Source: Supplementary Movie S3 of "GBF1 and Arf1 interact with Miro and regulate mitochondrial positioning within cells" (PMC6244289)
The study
The authors ask whether GBF1, a protein that activates the small G protein Arf1 and is best known from the Golgi, has any role in where mitochondria sit and how they move in cultured human cells. They use drugs, mutants and gene silencing.

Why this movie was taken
It is the drug-treated half of a pair used for tracking mitochondrial movement; the companion movie shows control cells given the solvent DMSO. Human RPE1 cells (retinal pigment epithelial line) were loaded with MitoTracker Orange, which labels mitochondria, for 30 min at 37 °C. Golgicide A (GCA, 10 µM), a specific GBF1 inhibitor, was added at time 0. Spinning disk images were taken every 30 s for 30 min (61 frames). Single greyscale panel: each time point is an average projection of 3 confocal slices, drift-corrected, background-subtracted and thresholded, so only segmented mitochondrial signal remains on black. No other structure is labelled. No clock or scale bar is visible in the two frames checked; recording was at 10 pixels per µm, so the frame is about 23 by 42 µm if not resized.

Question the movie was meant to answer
After GCA is added, do the distribution and movements of the mitochondrial network change over 30 min, and if so how?

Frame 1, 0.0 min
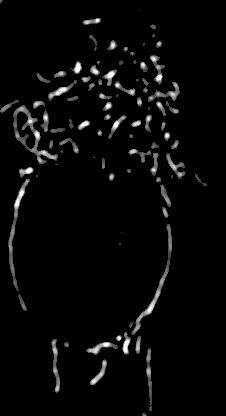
This RPE1 cell carries its mitochondria as a set of separate rods, short tubules and long threads, which MitoTracker Orange reveals. In human cells generally, kinesin-1 and dynein, coupled to mitochondria through Miro and TRAK adaptors, pull them along microtubules outward or toward the centrosome, while fission and fusion set their length. GBF1 loads Arf1 with GTP, chiefly at the Golgi, where active Arf1 recruits the COPI coat. Golgicide A blocks that exchange, so the experiment asks whether mitochondrial position and movement also depend on GBF1.

At time 0 the drug has had little time to act, so I take this as close to baseline. Mitochondria crowd on one side of a large empty oval about 16 µm across, almost certainly the nucleus. Most there are dots or rods of about 0.5–3 µm, with a few branched pieces and a looped cluster at the flank. Long threads, one over 10 µm, follow the nuclear sides, probably confined to narrow cytoplasm there, and only a few mitochondria lie beyond the opposite pole. The centrosome may sit on the crowded side, but it is unlabelled. Thresholding can erase thin, dim links, so the network may be more connected than it looks. Movement cannot be judged from one frame.

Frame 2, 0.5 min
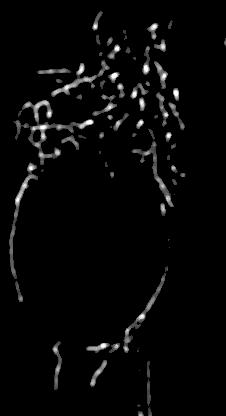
Mitochondria on the crowded side of the nucleus regrouped within 30 s, while most of those elsewhere held position. Several short rods now lie in longer tubules: one about 6 µm long runs obliquely where separate pieces lay, and another links a bright rod to the looped cluster, whose large loop has been reshaped. Motor-driven sliding that brings ends together, followed by fusion through mitofusins and OPA1, could do this. Overlap in projection, or dim links rising above threshold, could look the same, so the network may have been less fragmented at time 0 than it seemed.

The long thread on one nuclear flank lost about 4–5 µm of signal, through retraction, breakage, or dimming or loss of focus. The opposite flank thread and the rods beyond the far pole barely shifted, so motility is uneven within this cell. Nothing here can yet be credited to GBF1 inhibition, since such remodelling also occurs in untreated cells.

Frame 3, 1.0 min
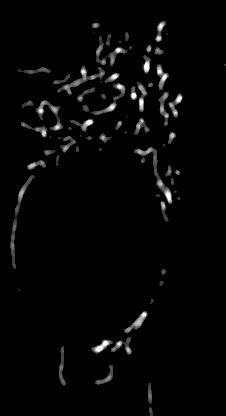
The mitochondria keep remodelling at much the same pace, and connections are lost as well as gained. The tube that linked the looped cluster to a bright rod is gone, leaving the rod in place with a thin side branch, while the loop has opened into an inverted V. Drp1-driven fission could cut such a link, but overlap or dimming would look alike, so a lasting fusion there is now doubtful. The 6 µm oblique tube persists, making a real joined mitochondrion more likely, and a neighbouring rod now meets it.

At the outer edge of the crowded side, one rod slid about 2 µm lengthwise, away from the cluster, probably along a microtubule. Threads on both nuclear flanks lost roughly 3–5 µm of signal; one leaves a thicker, brighter rod near the far pole, which fits retraction, though focus loss remains possible. Beyond that pole, one rod bent into a hook. One minute after Golgicide A, motility clearly continues, with no overall redistribution.

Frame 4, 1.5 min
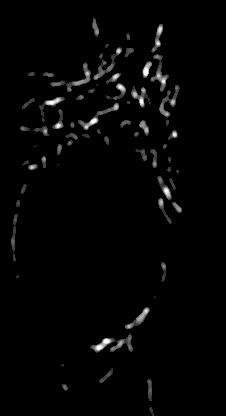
The mitochondria keep trading partners on the crowded side of the nucleus. A curved tube slid about 1–2 µm and now meets a bright bent rod end to end, forming a chain of roughly 5 µm. Motor-driven sliding followed by fusion could do this, though contact alone would look the same. Nearby, the long oblique tube now has a gap where it was continuous, and the piece beyond it lines up with a different branch. That fits fission and re-pairing, and weakens my earlier case that it was one stable mitochondrion.

The thread on one nuclear flank broke up below its elbow, while its bright rod crept about 0.4 µm toward the crowded side. The opposite flank thread became a row of beads along the same path, and a dim thread beyond the far pole shrank to two dots. Because the dim threads faded most, loss of focus or thresholding is likelier than a wave of fission. The other bright rod at that pole barely moved, and the overall distribution is unchanged.

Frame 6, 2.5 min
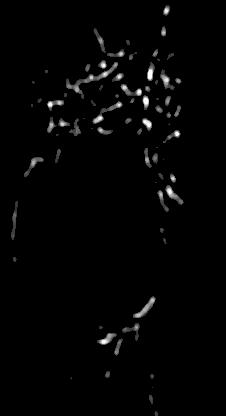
Mitochondria are moving in both directions at once, as expected if plus-end and minus-end motors are both still working. At the outer edge of the crowded side, one rod bent and then separated into two pieces. The leading piece ran about 2 µm away from the nucleus over the minute, while the trailing piece lagged and the gap between them widened. This is the best fission candidate so far, because one part was carried off. A neighbouring rod slid about 1 µm inward.

The gap in the long oblique tube closed, leaving a continuous tube of about 6 µm. Sliding and refusion fit, but so does a dim link crossing threshold. The chain persists through a thin neck but has lost its far arm. One flank thread went from beads to a continuous arc and then broke again, which favours focus or thresholding over fission.

Beyond the far pole, the mitochondria shifted together by about 0.5–1.3 µm toward the nucleus, and the bright rod of the flank thread crept about 0.9 µm with them. Over these first minutes the typical outer mitochondrion on the crowded side drifted the opposite way, also toward the nucleus, at about 0.2 µm/min. Residual frame drift cannot move both ends inward, so the network is probably starting to contract slowly, though the change in layout is still too small to see.

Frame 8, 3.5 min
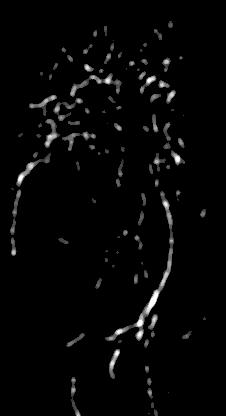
The cell has most likely not rebuilt its mitochondria here; a different layer of them has probably come into focus. By 3.0 min the mitochondria beyond the far pole and along the nuclear flanks had dimmed and shortened, and the 6 µm oblique tube had broken into pieces. Thirty seconds later, a continuous thread of roughly 17 µm follows one nuclear flank into the far pole, the opposite thread has refilled to about 11 µm, and small mitochondria appear across the nuclear oval, where none lay before. Those probably sit in the thin cytoplasm above or below the nucleus.

Motors could carry one mitochondrion that far in 30 s, but simultaneous growth, fusion and nuclear invasion across the whole cell is implausible. I now read the earlier flank-thread losses mainly as defocus, not retraction or fission. The crowded side changed too much to match individual mitochondria across this step, so it says nothing about GBF1 inhibition. The crowded pole persists.

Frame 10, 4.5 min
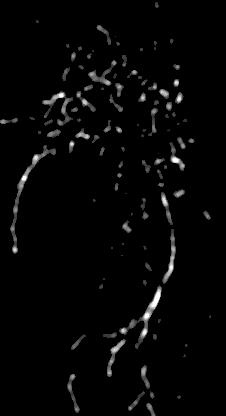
Mitochondria on the crowded side of the nucleus are separating into shorter units, while the flank threads hold their course. An arched tube about 5–6 µm long broke into three pieces within 30 s; the middle and end pieces stayed near their former sites, and by 4.5 min the middle one carried a side branch. The third piece curled, then lay as an oblique rod, if I have matched it correctly. Below it, a bent tube separated into a rod and a short piece. Nearby signal did not fade overall, so Drp1-type fission is a better explanation here than defocus, though thin links may have fallen below threshold.

One flank thread closed its gaps and kept its lower tip in place. The other gained gaps along an unchanged path, so I would not count those as cuts. Beyond the far pole, a curved rod extended about 1 µm toward the nucleus. Motility therefore persists without overall redistribution, and this brief fragmentation cannot yet be credited to GBF1 inhibition.

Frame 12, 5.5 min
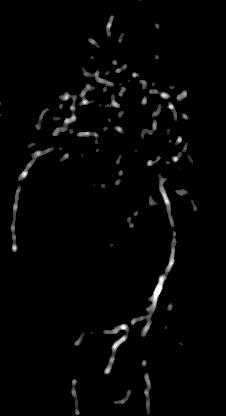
The mitochondria are joining again, so the break-up on the crowded side was not the start of lasting fragmentation. There, short pieces that curled into a C by 5.0 min now form a zigzag chain of about 6 µm, although I cannot match every piece. Beyond the far pole, an oblique rod advanced about 1 µm toward the nucleus and met a bright bent piece, making a hook, while two neighbouring rods lined up into a thread of about 4 µm. Motor-driven sliding followed by fusion fits, but contact alone would look the same.

One flank thread extended about 2 µm toward the crowded pole in two steps, partly over a line of dim dots, so gap filling may contribute. Its lower branch detached and reattached within the minute, which points to thresholding. Signal over the nucleus thinned, probably through defocus. At 5.5 min after Golgicide A, mitochondria still move and regroup, with no overall redistribution.

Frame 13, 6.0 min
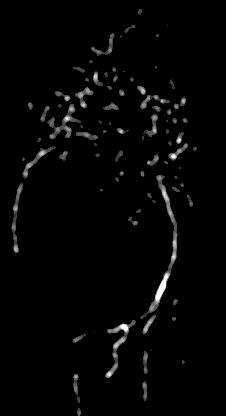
Mitochondria at the outer edge of the crowded side are still being pulled toward the nucleus. One 2 µm rod slid about 1.8 µm inward, keeping its orientation, and now meets an oblique rod that shifted less, forming a J. Dynein-type transport fits the direction, but microtubule polarity is unknown and joined ends need not mean fusion. Deeper in, the zigzag chain lost its upper link and gained side branches, and a branched tube near it was replaced by two separate pieces. On the opposite flank, a rod joined a neighbouring pair, so separation and contact run side by side.

The long flank thread closed its gap along an unchanged path, consistent with thresholding. Its side branch now touches the hook beyond the far pole, with only a faint link left to the thread, a possible partner exchange. Farther out, a thread probably moved about 1.4 µm toward the nucleus. Six minutes after Golgicide A, motility persists without overall redistribution.

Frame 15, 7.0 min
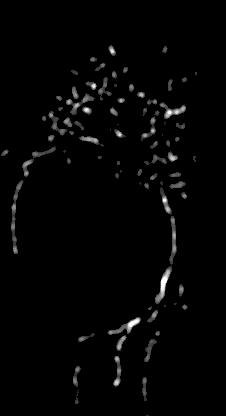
Mitochondria at the outer edge of the crowded side are withdrawing toward the nucleus or dropping out of view. The J that formed at 6.0 min came apart within 30 s, so that contact had not become a lasting fusion. Its outer arm is now a compact piece about 1 µm long near the old inner end, and the small signals farther out have gone. Minus-end transport fits, but defocus could contribute.

Beyond the far pole, the hook's tail separated from its head and broke in two. These gaps persist, and the pieces moved: the bright head advanced about 1 µm toward the flank thread, while the tail straightened and swung. Fission is therefore likelier here than thresholding. The link to the flank thread vanished, weakening my partner-exchange idea.

Near the opposite flank, small pieces gathered into a bright branched mitochondrion, so joining continues. The flank threads hold their paths despite new gaps, but the bright segment within one of them crept about 0.6–0.7 µm along it toward the crowded side. Inward movement therefore comes from both ends of the cell, not only from the outer edge, though one minute is too brief to credit it to GBF1 inhibition.

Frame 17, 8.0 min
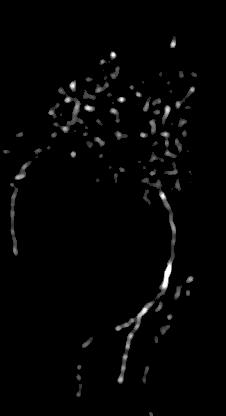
Beyond the far pole, the hooked mitochondrion is being pulled along its length toward the nuclear flank while its far end stays nearly fixed. Its bright head advanced about 1.8 µm in one minute, while the tail tip moved only about 0.5 µm. The tail first drew into a thin neck behind the head, then became a continuous, beaded thread of roughly 6 µm. A motor pulling the head along a microtubule against an anchored or dragging tail would produce this. The tail gaps I read as likely fission closed within 30 s, so thin links below threshold, or brief separation and refusion, now fit at least as well.

The head now almost meets the lower end of the long flank thread, which itself became continuous; fusion is not shown. The bright branched mitochondrion on the crowded side came apart, so that joining did not last. The opposite flank thread kept its lower tip. The bright flank segment has now crept about 3 µm since 3.5 min, and the crowded side's outer border lies about 2 µm closer to the nucleus than at 6.0 min. Eight minutes after Golgicide A the layout is still recognisable, but the network is narrowing slowly from both ends.

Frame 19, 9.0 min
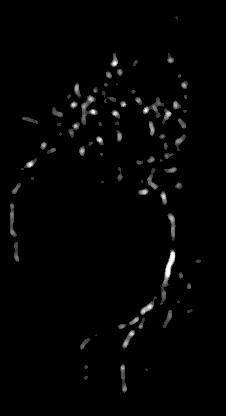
The long mitochondria beside the nucleus are being stretched or divided as their parts move in different directions. On one flank, a bright rod slid about 1.1 µm toward the crowded pole and a lasting gap opened ahead of it, while the hook's tail beyond the far pole broke and its end piece moved about 0.9 µm the other way. Opposing motor pulls with Drp1-type fission would fit. Thresholding may exaggerate the gaps, as earlier ones closed within 30 s. The hook's head stalled, so the pull I inferred at 8.0 min was not sustained.

On the opposite flank, a bright piece moved about 1.5 µm toward the crowded pole, mostly in the first 30 s, while the thread's lower tip crept the other way. At the outer edge, two compact mitochondria moved inward by about 1.7 and 0.7 µm and now trail thin outward tails, consistent with dynein-type pulling. Deeper in, a curved tube persists and touches a neighbour. Flank and outer-edge mitochondria are thus moving toward each other, into the crowded mass, which is contraction rather than a shift of the whole cell. Whether GBF1 inhibition drives it cannot be told from this cell alone.

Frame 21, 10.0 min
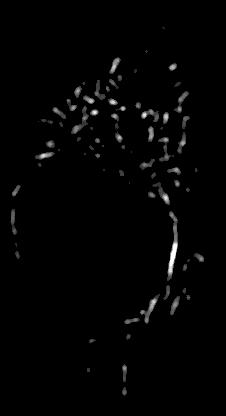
Motors keep hauling some mitochondria along the nuclear flanks while their neighbours stay put. On one flank, the bright piece already heading for the crowded pole kept going, covering about 1.7 µm in two similar steps, while the thread behind it barely moved, so this is a sustained run of single-organelle transport. On the other flank, the bright rod advanced about 0.7–1 µm the same way, and the gap ahead of it filled within 30 s. I was wrong to call that gap lasting, so it no longer supports fission.

Beyond the far pole, the hook's tail pieces joined into a curved tube meeting the head, then separated again, while the end rod faded to a dot, perhaps by defocus. On the crowded side, a branched tube split and its lower part then met a neighbouring rod, so contact and separation still alternate. At the outer edge, one compact mitochondrion moved about 0.8 µm inward. Ten minutes into Golgicide A, the network spans less of the cell than at 6 min: its outer border has moved in by about 2.5 µm and the far-pole signal has thinned, part of it through dimming.

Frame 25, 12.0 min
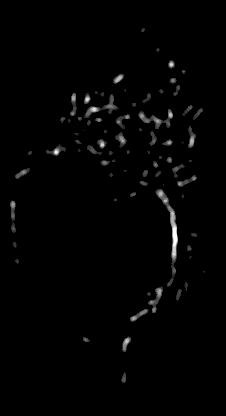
Mitochondria are converging on the crowded mass from both ends of the cell. On one flank, the bright segment advanced about 2 µm along the thread, close to the 0.8 µm/min it has averaged since 1.0 min, and the thread's lower end and the hook's head followed by about 1.4 µm. At the opposite end, a bright rod on the outer edge moved the other way, about 1.3 µm toward the nucleus. The thread met a shorter mitochondrion ahead of it by 10.5 min and has stayed continuous since, making this a better fusion candidate than the earlier contacts, though matrix mixing is not tested. Beyond the far pole, two aligned rods shifted together by about 1 µm in 30 s. The leading one then crept on to nearly 3 µm, while its partner slowed. On the opposite flank, a second rod covered about 1.8 µm in one minute, then stopped, while the piece ahead of it moved on more slowly.

Dynein-type transport toward a centrosome within the crowded mass would fit movement from both sides; cytoplasmic flow in one direction would not, though contraction of the cell could. Within the crowded side, an arched tube joined a rod, released it within 30 s, then joined a different neighbour, so brief contacts continue. Whether this convergence reflects GBF1 inhibition requires the DMSO cell.

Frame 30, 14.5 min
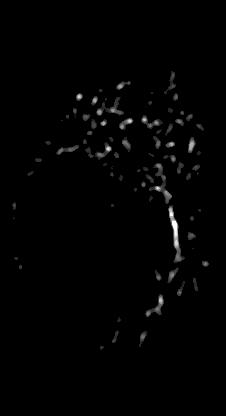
Mitochondria at the crowded end of the long flank thread have changed partners. By 12.5 min a gap separated the thread from its tip, and it was still open at 14.5 min, so the contact I favoured as fusion at 12.0 min did not last. The freed tip gained side branches. Next to it, short pieces curled into a loop about 2 µm across, closed at 14.0 min, then opened into a chain that meets the tip. Fission and re-pairing fit, but touching tubes would look alike.

Inward transport slowed on the long-thread flank, where most of the bright segment's advance of about 1.3 µm came in the first 30 s, but it went on elsewhere. Beyond the far pole, the hook broke up, re-formed and moved its tail about 1.6 µm toward that flank, and a rod beyond it shifted as far. One rod on the opposite flank probably covered about 2 µm in 30 s, then stalled and dimmed. The opposite flank rod faded within 30 s without moving, pointing to defocus. The faintest outermost mitochondria at both ends disappeared, almost in place at the crowded end, but the bright outer rod there could be followed throughout and crept about 0.9 µm toward the nucleus. The smaller spread is therefore part real retraction, part lost signal.

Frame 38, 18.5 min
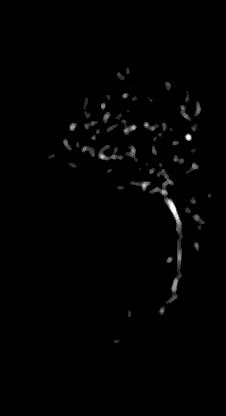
The mitochondria are drawing together, partly through real transport toward the crowded mass from both sides. Beyond the far pole, one rod advanced about 2 µm toward the flank over 2.5 min, then disappeared near the hook, while the hook's tail straightened toward the flank thread. At the border of the crowded side with the opposite flank, two rods crept inward by about 1–2 µm. At the outer edge, the two brightest mitochondria crept about 1 µm the other way, toward the nucleus, although a few faint ones appeared beyond them. Dynein-type pulling toward a common centre fits, as would contraction of the cell; flow in a single direction does not. The opposite flank is now empty, but a rod of about 3 µm was seen there at 15.0 min only, so defocus probably contributes.

Aligned pieces behind the long flank thread linked into a nearly continuous path of about 12 µm, through fusion or gap filling. Its leading end touched the branched tip at 18.0 min and had nearly separated 30 s later; a tube at the nuclear edge of the crowded side also joined and split. Contacts therefore remain brief. Long displacements are also rarer than in the first minutes. Without the DMSO cell, none of this can be credited to Golgicide A.

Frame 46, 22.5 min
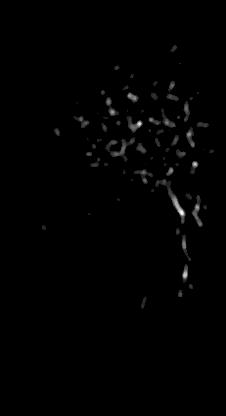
Mitochondria beside and beyond the nucleus are still creeping toward the crowded pole. Over four minutes the rod beyond the far pole and the lower end of the long flank thread each shifted about 1.9 µm, steadily, while the thread's bright upper segment, which led earlier, nearly stopped. At about 0.5 µm/min this is far slower than dynein complexes in human cells, which run at about 1.2 µm/s [PMC13016606], so dragging by cytoplasm, a change in nuclear or cell shape, or rare short runs now seem likelier than uninterrupted motor hauling. The outer edge of the crowded side crept the opposite way, at about 0.2 µm/min, and a bright mitochondrion within that side stayed almost in place while elongating from a dot into a rod, so simple frame drift cannot explain everything.

The flank thread moved outward from the nucleus and again shows gaps. Its branched tip joined, separated and rejoined, while a neighbouring rod twice touched the tip and let go, so contacts remain reversible. A C-shaped mitochondrion persisted and shifted about 1.2 µm toward that flank.

Faint pieces reappear on the opposite flank, so I was wrong to call it empty at 18.5 min. The skew persists, but crediting Golgicide A still requires the DMSO cell.

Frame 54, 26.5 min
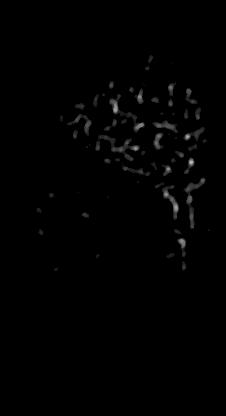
The mitochondria on the long-thread flank are compacting toward the crowded pole. The thread's bright lower rod advanced about 3 µm in uneven steps, while the bright upper segment stayed at nearly the same height and shifted slightly toward the nucleus, so the gap between them shrank. That difference argues against my 22.5 min idea of dragging the whole flank together; intermittent dynein-type pulling, or drag confined to the lower cytoplasm, fits better. The rod beyond the far pole crept about 2 µm the same way, then vanished within 30 s, probably by defocus, so the final step in narrowing is not transport.

Away from this flank the convergence has nearly run its course: mitochondria in the middle of the crowded side jitter with no net drift. On that side, two pieces joined by 23.0 min into a tube of about 2.5 µm that has lasted, as has a nearby C from 24.0 min. Not all contacts are brief, though fusion is unproven. The upper segment's tip still forks and rejoins. Faint dots persist on the opposite flank and over the nucleus, so the skew is incomplete; they hardly move, so not all of them need be mitochondria.

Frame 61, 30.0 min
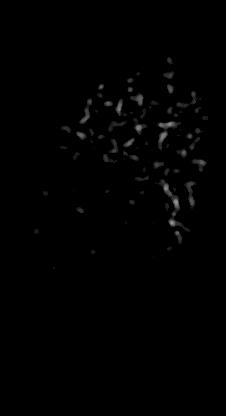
Mitochondria on the long-thread flank are still packing toward the crowded pole, in bursts rather than by steady creep. The bright lower rod advanced about 2 µm, over half of it between 28.0 and 29.0 min, then stopped at the upper segment, nearly closing their 2 µm gap. It also turned sideways and now carries an oblique arm, with a separate piece behind it. The neighbouring thread pulled in its lower end by about 2 µm, mostly within 30 s. The upper segment's lower end held still, so intermittent dynein-type pulling still fits better than whole-flank drag. Elsewhere the compaction has levelled off.

On the crowded side, the 2.5 µm tube has now lasted seven minutes, making it the best fusion candidate. The C persisted but straightened, while tubes at the nuclear edge broke into short pieces or faded, perhaps by fission or defocus.

Faint mitochondria persist on the opposite flank, and some reappear beyond the crowded side. The cell ends with its bright mitochondria spread over about half the distance they covered at the start. Motility survives 30 min of Golgicide A, but only about a third of mitochondria now move more than 0.3 µm in 30 s, against about 60% at first. The companion DMSO cell kept its motility and narrowed much less, which fits an effect of GBF1 inhibition, but it too drew mitochondria back from its extensions, and one cell per condition cannot settle it.

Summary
Motors move mitochondria along microtubules, while fission and fusion set their length. GBF1 activates Arf1, and Golgicide A blocks that step. At 0 min the mitochondria were already polarised, with short pieces crowded at one nuclear pole, long threads along both flanks and a few mitochondria beyond the far pole. They slid both ways and repeatedly touched and separated, and the changes at 3.5 min were mostly focal. Beneath this traffic the network slowly contracted. The bright part of one flank thread crept toward the crowded mass from the first minutes, at about 0.8 µm/min until 13 min, then slowed and nearly stopped by about 18–20 min. The crowded side's outer edge moved the opposite way, one bright mitochondrion travelling about 4 µm toward the nucleus between 8 and 18.5 min. The narrowing was visible by 8–10 min and levelled off from about 22 min, although the long-thread flank kept packing. By 14.5 min the opposite thread was reduced to scattered pieces, and by 30 min no mitochondria were detected beyond the far pole. Dynein-type pulling toward a centrosome within the crowded mass probably contributed, but defocus and dimming exaggerate the loss.

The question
Yes for this cell; the cause is only partly answered. The 40 brightest mitochondrial spots drew in from a spread of about 11 µm to 6 µm (root-mean-square distance from their centre), by convergence from both ends, which frame drift cannot produce. About 65% of displacements over 0.3 µm pointed inward. Movement did not stop, but the share of mitochondria moving that far in 30 s fell from about 60% to 35%, most of the drop by 15–20 min. In the DMSO cell the spread fell only from about 12.7 to 11 µm, about 55% of moves pointed inward, and motility stayed near 60%. The difference fits GBF1 inhibition. However, the DMSO cell also withdrew mitochondria from its extensions and contracted weakly, both movies dim strongly, and there is one cell per condition with no centrosome or outline. Short pieces were present from the start, so lasting drug-induced fragmentation is not shown.

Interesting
First, mitochondria converged slowly from opposite sides. GBF1 loss might shift the motor balance toward dynein; in mouse fibroblasts, losing Miro collapses mitochondria around the nucleus, and TRAK2 with Miro1 drives them inward [PMC5793800]. Yet 0.8 µm/min is far below dynein's roughly 1.2 µm/s in human cells [PMC13016606], so rare short runs, drag or cell contraction could also explain it. I am fairly sure of the movement, unsure of the cause. Labelling centrosome, microtubules and membrane, with dynein inhibition or Miro depletion, would separate these.

Second, motility declined as the network packed, and not in the DMSO cell. Crowding, arrival at the microtubule minus ends, or weaker outward transport could do this; faster imaging with direction-resolved tracking in many cells would tell.

Third, most contacts ended within minutes, though a 2.5 µm tube lasted from 23.0 to 30.0 min. They could be transient fusions or mere touching; I cannot tell which. Photoactivated matrix GFP would show mixing, and Drp1 or mitofusin depletion would test the machinery.

